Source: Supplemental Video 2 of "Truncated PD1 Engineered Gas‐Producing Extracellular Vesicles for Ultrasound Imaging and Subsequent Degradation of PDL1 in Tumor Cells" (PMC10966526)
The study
The authors engineer extracellular vesicles from HEK293T cells to display a truncated PD1 (tPD1, the extracellular part of PD1 fused to the vesicle membrane protein PTGFRN), designed to bind PDL1, and load them with Ca(HCO3)2, intended to release CO2 gas in acidic compartments. They test the vesicles on 4T1 mouse breast carcinoma cells and in mouse tumours.

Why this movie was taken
To follow PDL1 in living cells after vesicles are added. 4T1 cells were transfected with a PDL1-GFP fusion (green). Vesicles are labelled with DiI (red), lysosomes with LysoTracker Deep Red (shown yellow) and nuclei with Hoechst (blue), apparently overlaid on a transmitted-light image. Single panel, live-cell imaging station. The paper compares tPD1 vesicles with unmodified control vesicles (Gp-EV None); this file is probably the tPD1 condition, but no label confirms it. Frame interval, total duration and scale are not given for the movie.

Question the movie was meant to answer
What happens over time to the PDL1-GFP signal, the vesicles and the lysosomes, and how do their positions relate to one another?

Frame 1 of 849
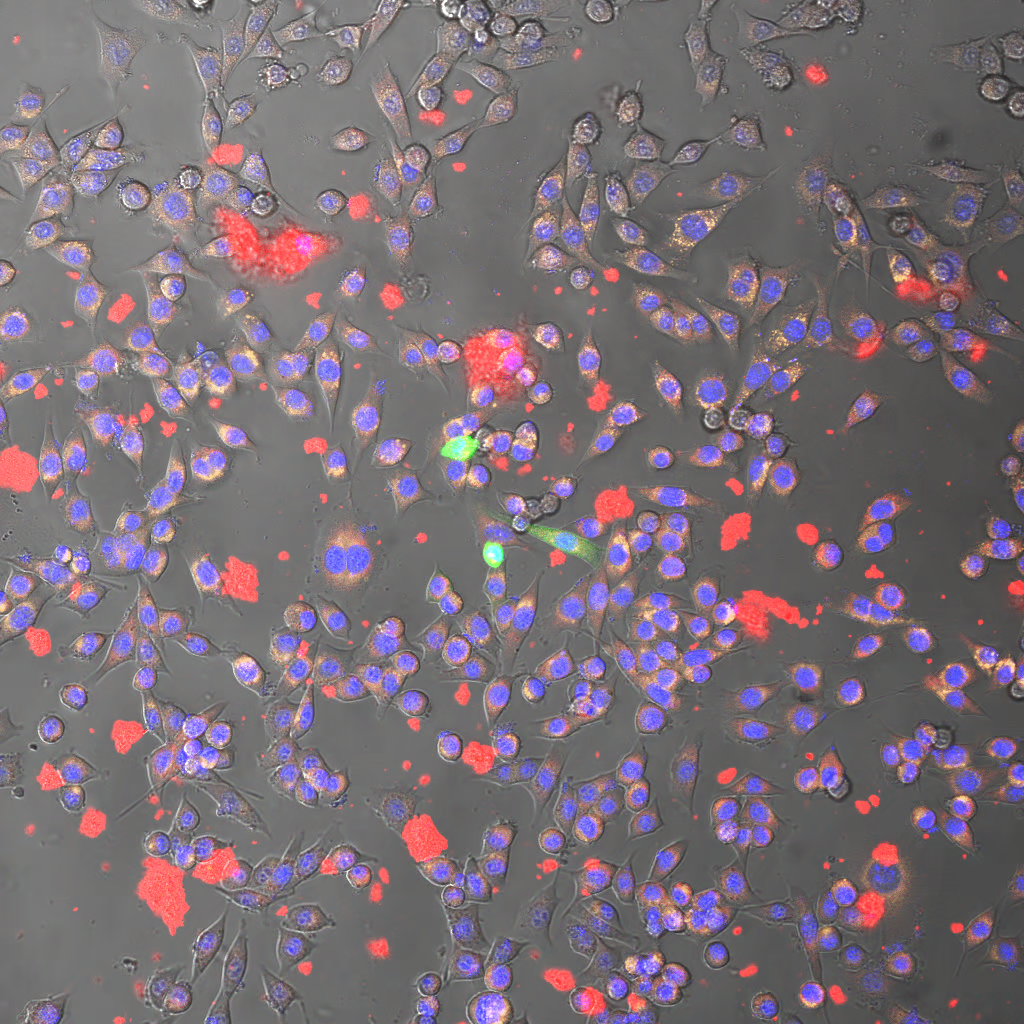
These 4T1 carcinoma cells normally carry PDL1 on their surface, where it engages PD1 on T cells and restrains them. In other tumour cells, PDL1 cycles between the plasma membrane and recycling endosomes, with CMTM6 sparing it from lysosomal breakdown. Vesicles bearing many tPD1 copies could cluster PDL1, drive its endocytosis and divert it to lysosomes, where acid should turn the bicarbonate cargo into CO2. LysoTracker accumulates only in acidic compartments, so it would also report loss of acidity or lysosomal rupture.

At the start, the cells form a subconfluent, mostly attached culture of spindle-shaped and rounder cells. Their lysosomes are acidic, gathering as LysoTracker puncta beside many nuclei. Only three cells clearly express PDL1-GFP: two are compact and bright, while a dimmer, elongated one carries it along its body. With so few, PDL1 fate will rest on individual cells, and overexpression may load their secretory pathway as well as their surface.

Most strong DiI signal lies between cells in clumps up to cell size or larger, far bigger than single vesicles, so these are probably vesicle or dye aggregates. A few clumps overlie cells, but binding or uptake cannot be distinguished. Fainter cytoplasmic signal in many cells could be early uptake, transferred dye or spectral overlap with LysoTracker.

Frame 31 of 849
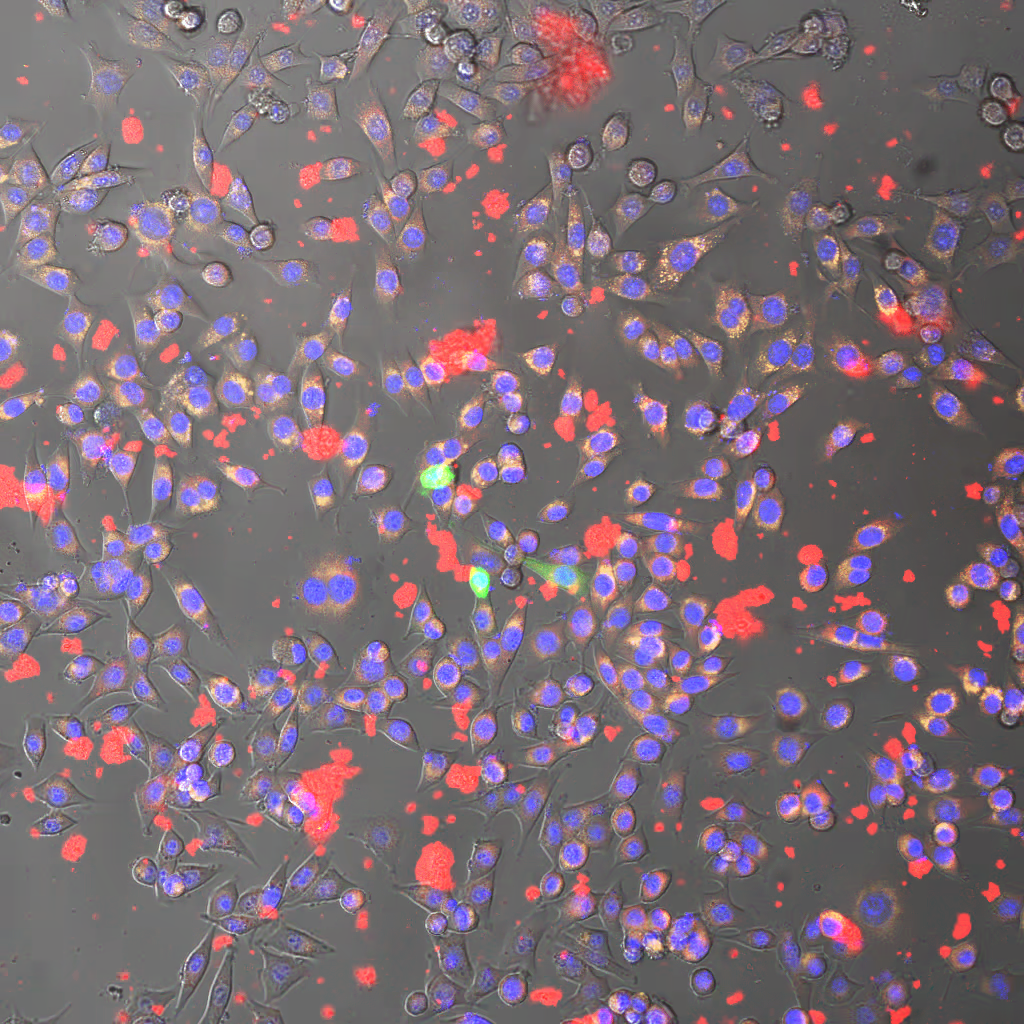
The vesicle material is still mostly outside the cells, in two states. Some DiI clumps are loose: one large clump sweeps past several cells to the culture's upper edge, and others shift or regroup, which fits convection or settling rather than cell transport. Others are held: in the upper right, clumps overlying several cells keep their positions on those cells as the whole field drifts, so they are probably adherent. This strengthens the case for attachment, but not for PDL1-specific binding or internalization. Smaller DiI patches now overlie a few more cells.

All three PDL1-GFP cells keep their signal. The upper compact cell changes its outline only slightly, and the elongated cell is as bright as at the start, so PDL1 loss has not begun there. DiI clumps have come to lie beside both compact cells, without resolvable co-localization or GFP puncta forming. LysoTracker stays perinuclear while its area grows by about half; Hoechst area also rises by about a fifth, so dye loading or focus probably contributes. Lysosomes stay acidic, with no sign of widespread rupture or of gas release.

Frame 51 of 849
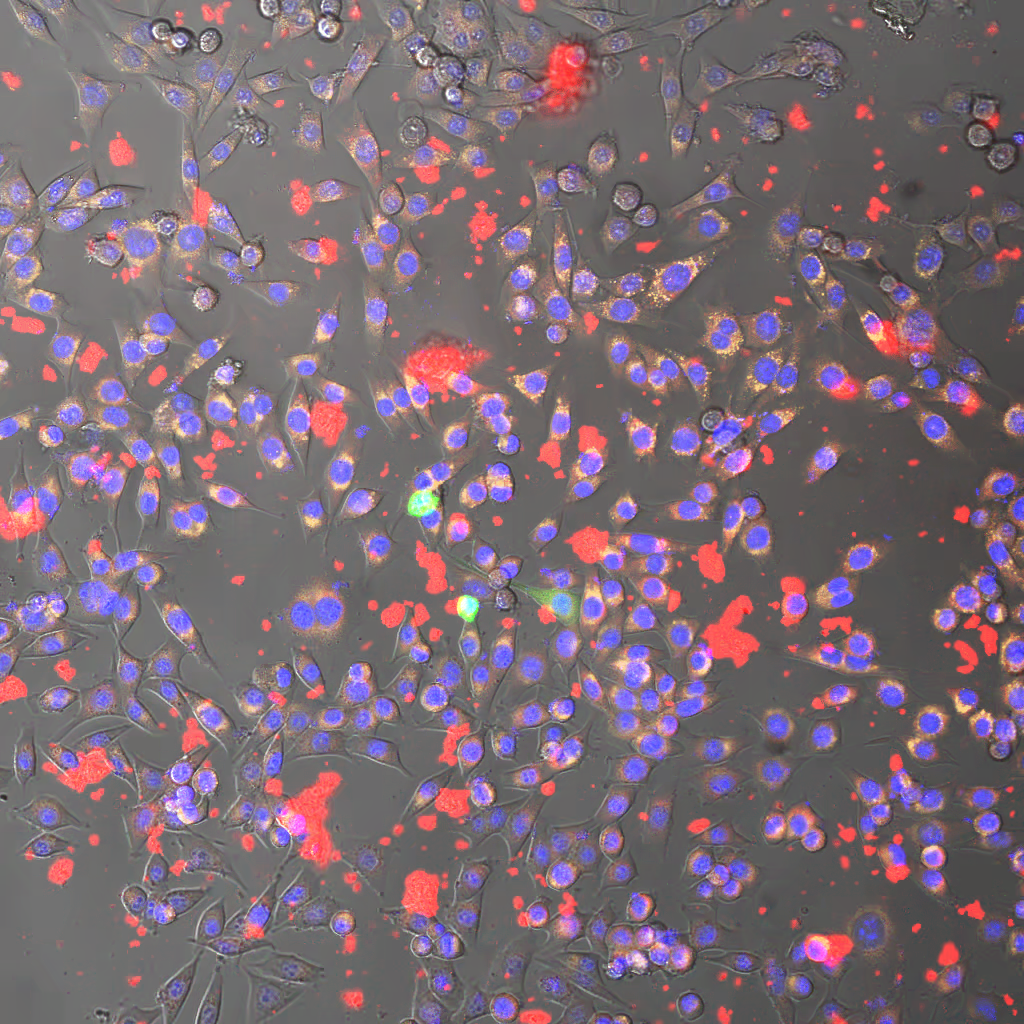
The vesicle material is settling onto the culture rather than visibly entering cells. Most large DiI clumps now keep their places relative to neighbouring cells as the whole field drifts. The clump that earlier swept to the culture's upper edge stays there and becomes more compact. Settling and continued aggregation would explain this without PDL1 binding, and clumps this large are probably too big for ordinary endocytosis. Only single vesicles or small clusters, unresolved here, could readily take that route.

The lower compact PDL1-GFP cell gives the first hint of overlap: by frame 41, with a DiI clump against its edge, a corner of it shows mixed signal, while most of the cell stays GFP-only. Vesicle contact with PDL1-rich membrane would fit, but so would material lying over the cell. The upper compact cell becomes smoother and rounder, probably as it loosens its spread contacts, and the elongated cell dims slightly. Beside the upper cell, DiI overlies a rounded neighbour without detectable GFP, so contact does not require visible PDL1-GFP; endogenous PDL1 or nonspecific adhesion could account for it. Perinuclear LysoTracker shows no clear loss, giving no evidence of lysosomal disruption.

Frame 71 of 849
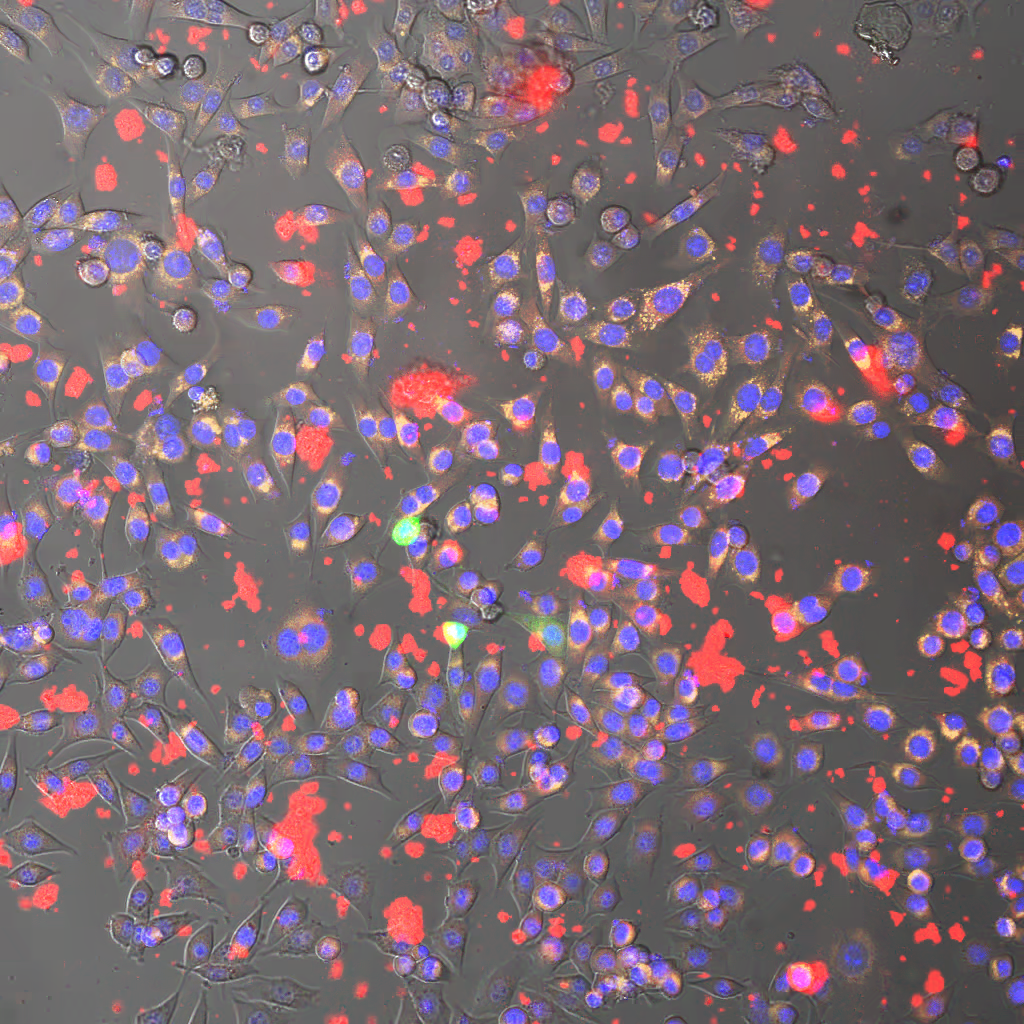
Cells and vesicle aggregates are now coming into closer contact, probably because motile 4T1 cells crawl onto or beneath settled material. Right of the central cell cluster, a DiI clump that lay mostly beside a cell now overlaps its nucleus and body, and another at the cluster's upper edge now covers part of a cell. Neither cell has visible PDL1-GFP, so migration and nonspecific adhesion explain this as well as tPD1 binding, and overlap in projection does not show internalization.

The lower compact PDL1-GFP cell's region of overlap with DiI or LysoTracker grows from about a third to roughly half of its signal, from the side nearest a DiI clump. Vesicle spreading over PDL1-rich membrane could do this, but a clump lying over the cell or saturated signals could too. The upper compact cell keeps its smooth, rounded outline and stays almost purely GFP-positive. A DiI clump now lies against the elongated cell, whose PDL1-GFP is only slightly weaker. Perinuclear LysoTracker persists across the culture, so lysosomes show no general loss of acidity.

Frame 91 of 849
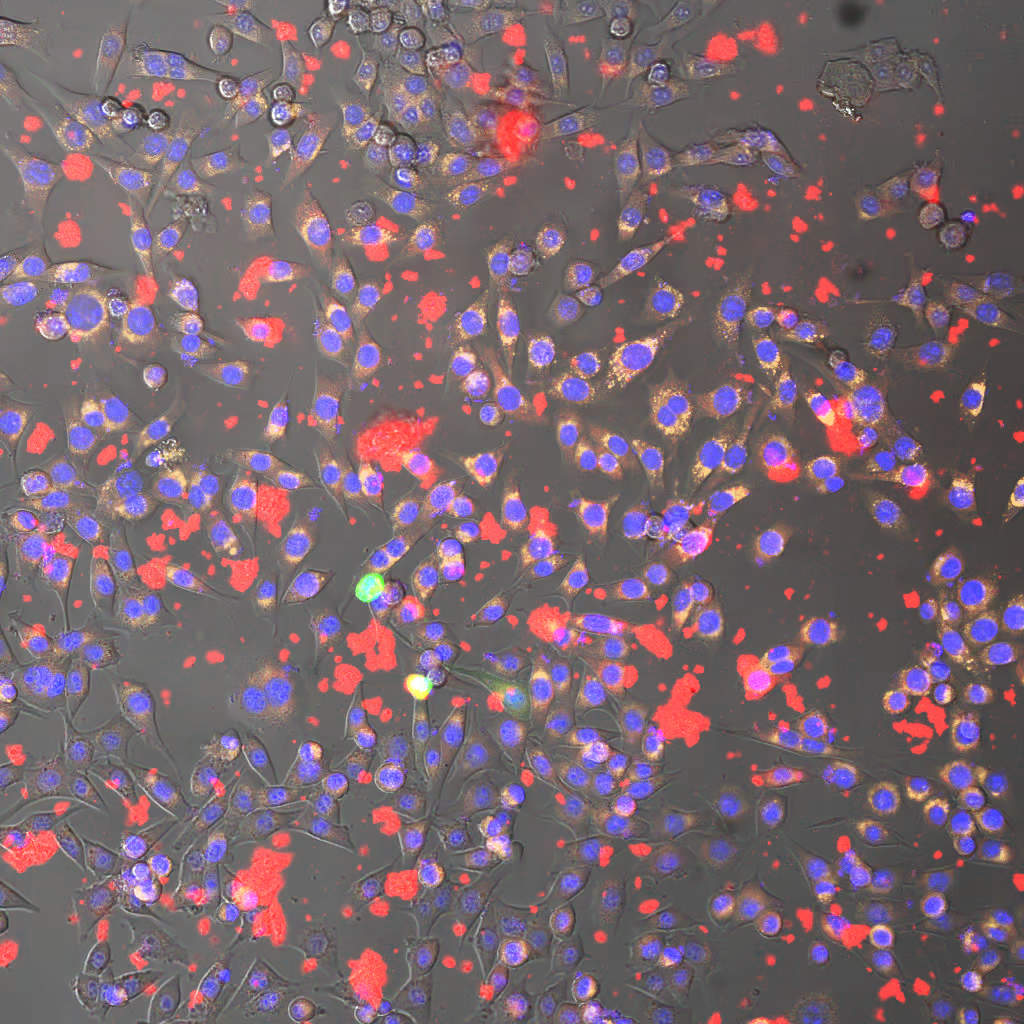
All three PDL1-GFP cells now differ. The lower compact cell's signal shifts steadily over this interval from about half GFP-only to mostly mixed with DiI or LysoTracker, with only a little GFP-only area left. This strengthens the earlier hint of overlap. It would fit vesicles gathering on PDL1-rich membrane, or PDL1 entering acidic compartments, but no separate puncta resolve. A clump spreading over a rounded cell, or dye uptake by a dying one, could look the same.

The elongated cell loses about two fifths of its PDL1-GFP contrast while it stays spread and attached, with its nucleus hardly changing in brightness. Focus alone therefore explains this poorly; PDL1 turnover or bleaching could. A DiI clump touches it, but no GFP-positive puncta form. The upper compact cell stays round and almost purely GFP-positive, although a DiI clump lies just below it, so contact alone is not enough and PDL1 shows no common response.

Elsewhere, adherent DiI clumps stay with their cells as the whole field drifts, and the clump right of the central cluster still overlies its cell. Perinuclear LysoTracker persists, so lysosomes there show no general loss of acidity.

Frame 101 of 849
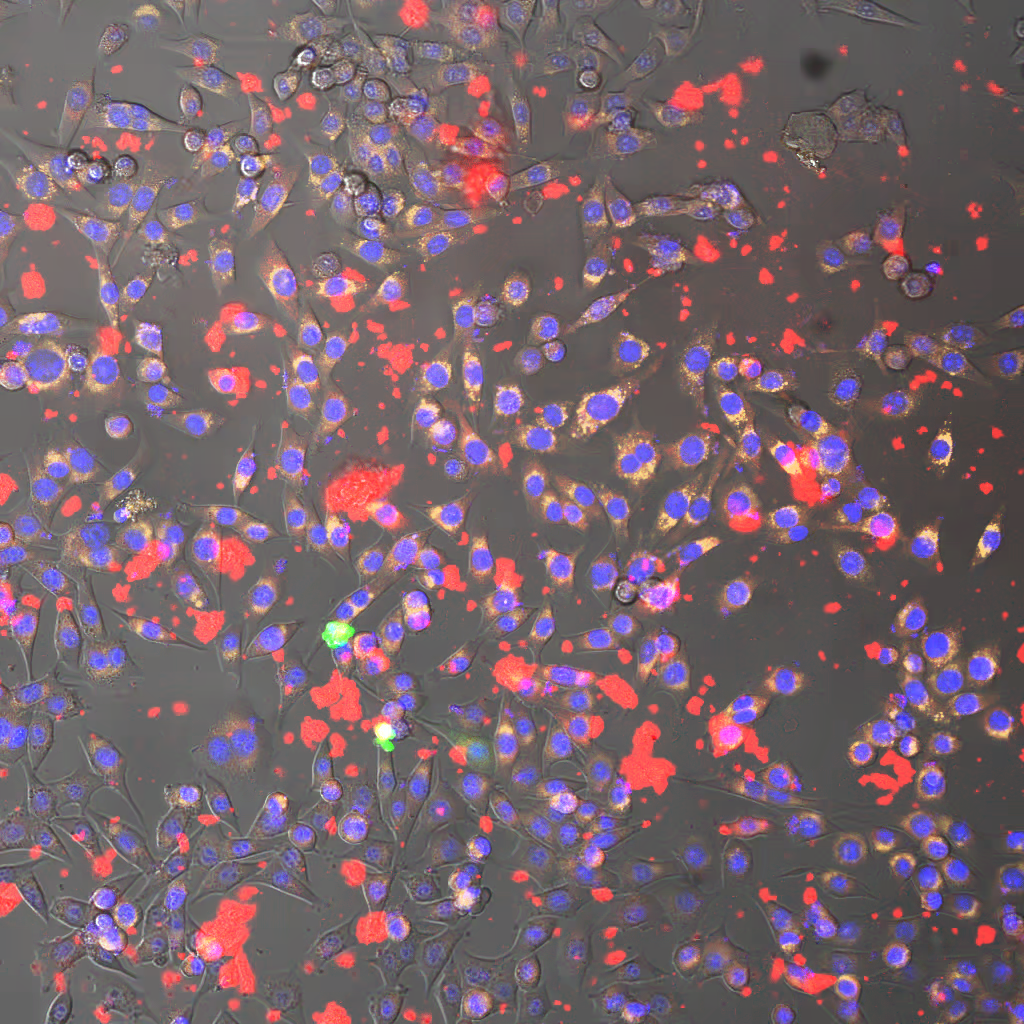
Both compact PDL1-GFP cells are now remodelling their surfaces, probably by blebbing, in which the membrane detaches locally from the actin cortex and cell pressure pushes it outward. The upper cell, smooth and round before, becomes lobed again around a paler core. The lower cell puts out a GFP-rich lobe from a whitish core where GFP overlaps other labels. PDL1-GFP in the lobes without evident DiI or LysoTracker fits surface membrane excluding vesicles and lysosomes. Recurrent blebbing can occur in stressed living cells as well as in early death, and nothing here ties it to gas release.

The lower cell's return to a clear GFP-only area weakens the earlier reading of a steady shift toward overlap; cell rotation, focus or moving DiI material could explain that change as well as PDL1 trafficking. The elongated cell keeps its dim GFP. Elsewhere, adherent DiI clumps still travel with their cells during field drift, and perinuclear LysoTracker persists, so lysosomes show no widespread loss of acidity.

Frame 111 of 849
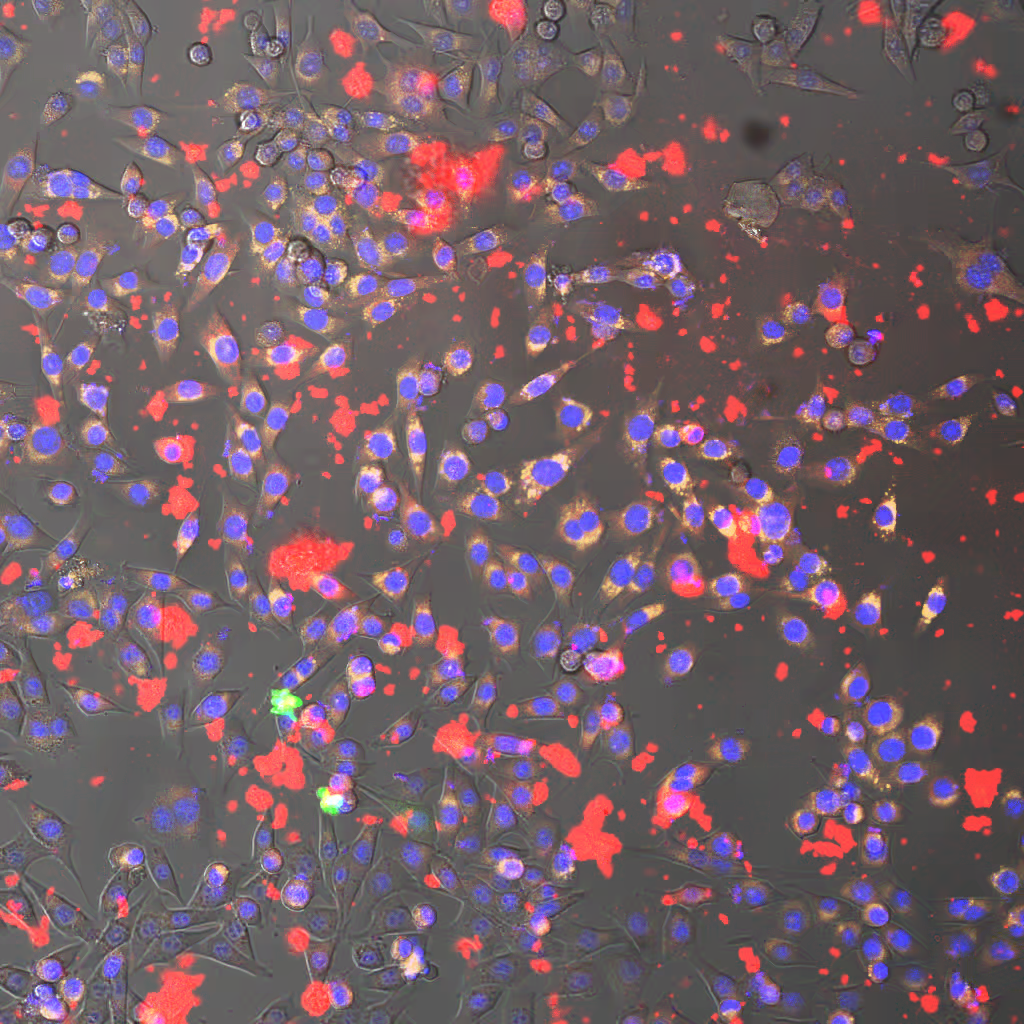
The two compact PDL1-GFP cells keep reshaping, which fits continuing blebbing driven by cortical contraction. Both change within a single image step, so the speed of the movement is unknown. The upper cell turns from a lobed mass into a star-like form with several separate GFP-rich projections, though retraction around adhesion points could also produce this. The lower cell's GFP lobe moves from below its mixed core to the side, and the GFP-only area grows. Its overlap with DiI or LysoTracker is therefore not progressing steadily, which weakens delivery of PDL1 to lysosomes as the explanation. The elongated cell dims further but stays positive; its neighbours lose contrast too, so focus contributes here.

Cells and most DiI clumps shift together in one abrupt jump, a stage displacement rather than migration. Clumps overlying cells right of the central cluster keep their places on them, consistent with adhesion. The diffuse clump among the upper cells, however, moves relative to them and spreads, so some aggregates are still loose. Perinuclear LysoTracker persists, giving no sign of widespread loss of lysosomal acidity.

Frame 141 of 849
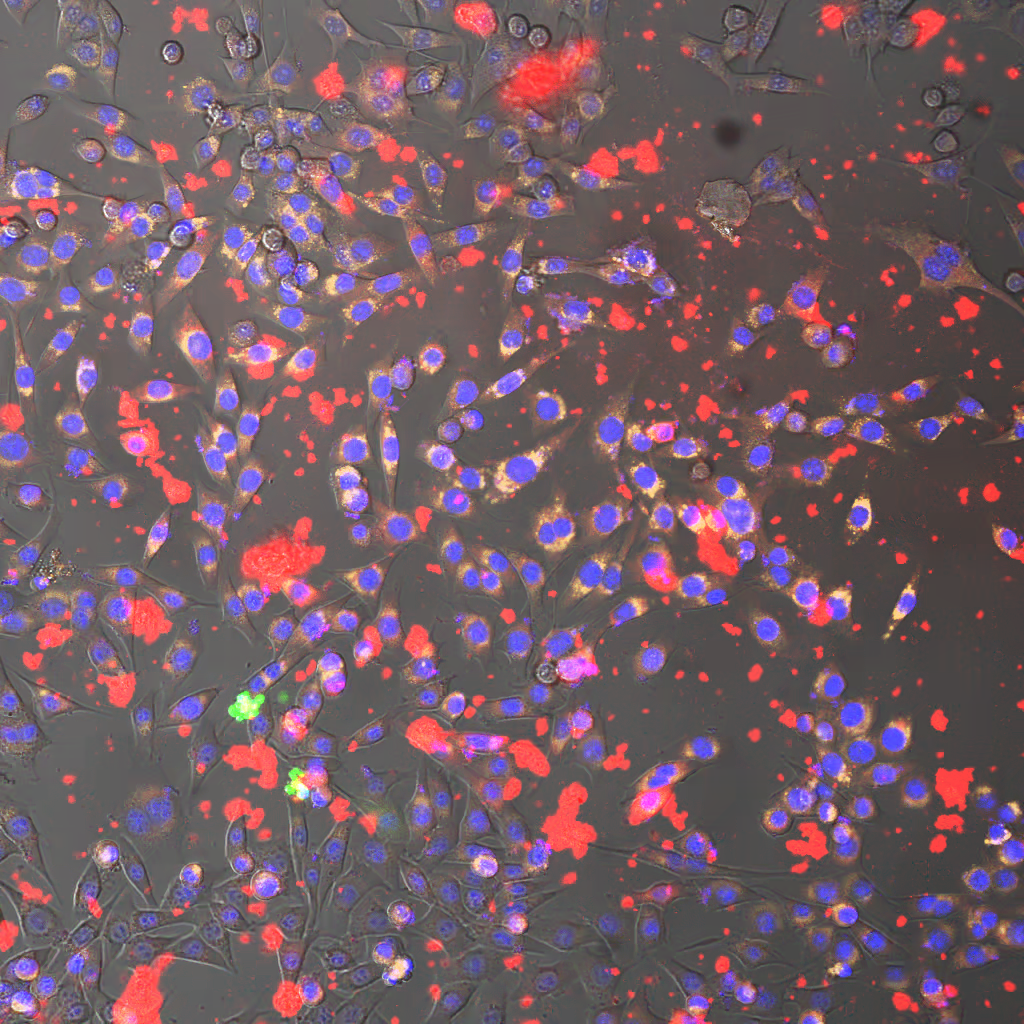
Both compact PDL1-GFP cells now look increasingly like dying cells, though death is not proven. The upper cell rounds its star-like projections into a rosette of GFP-rich lobes, favouring blebs over retraction around adhesion points. A small, faint GFP-positive body appears beside it at the end, possibly a shed bleb, though an out-of-focus fragment or another weak expresser could look the same. The lower cell breaks its signal into several GFP, whitish and yellowish patches. That mosaic could mean apoptotic fragmentation with DiI or LysoTracker between lobes, so it is weak evidence for PDL1 reaching lysosomes. The elongated cell remains barely positive.

The diffuse DiI clump among the upper cells slides off toward the culture's upper edge, leaving most cells it covered without comparable DiI. Its overlap was therefore largely not stable attachment. Clumps right of the central cluster stay with their cells, and a small DiI spot appears over one cell's nucleus there. Perinuclear LysoTracker persists.

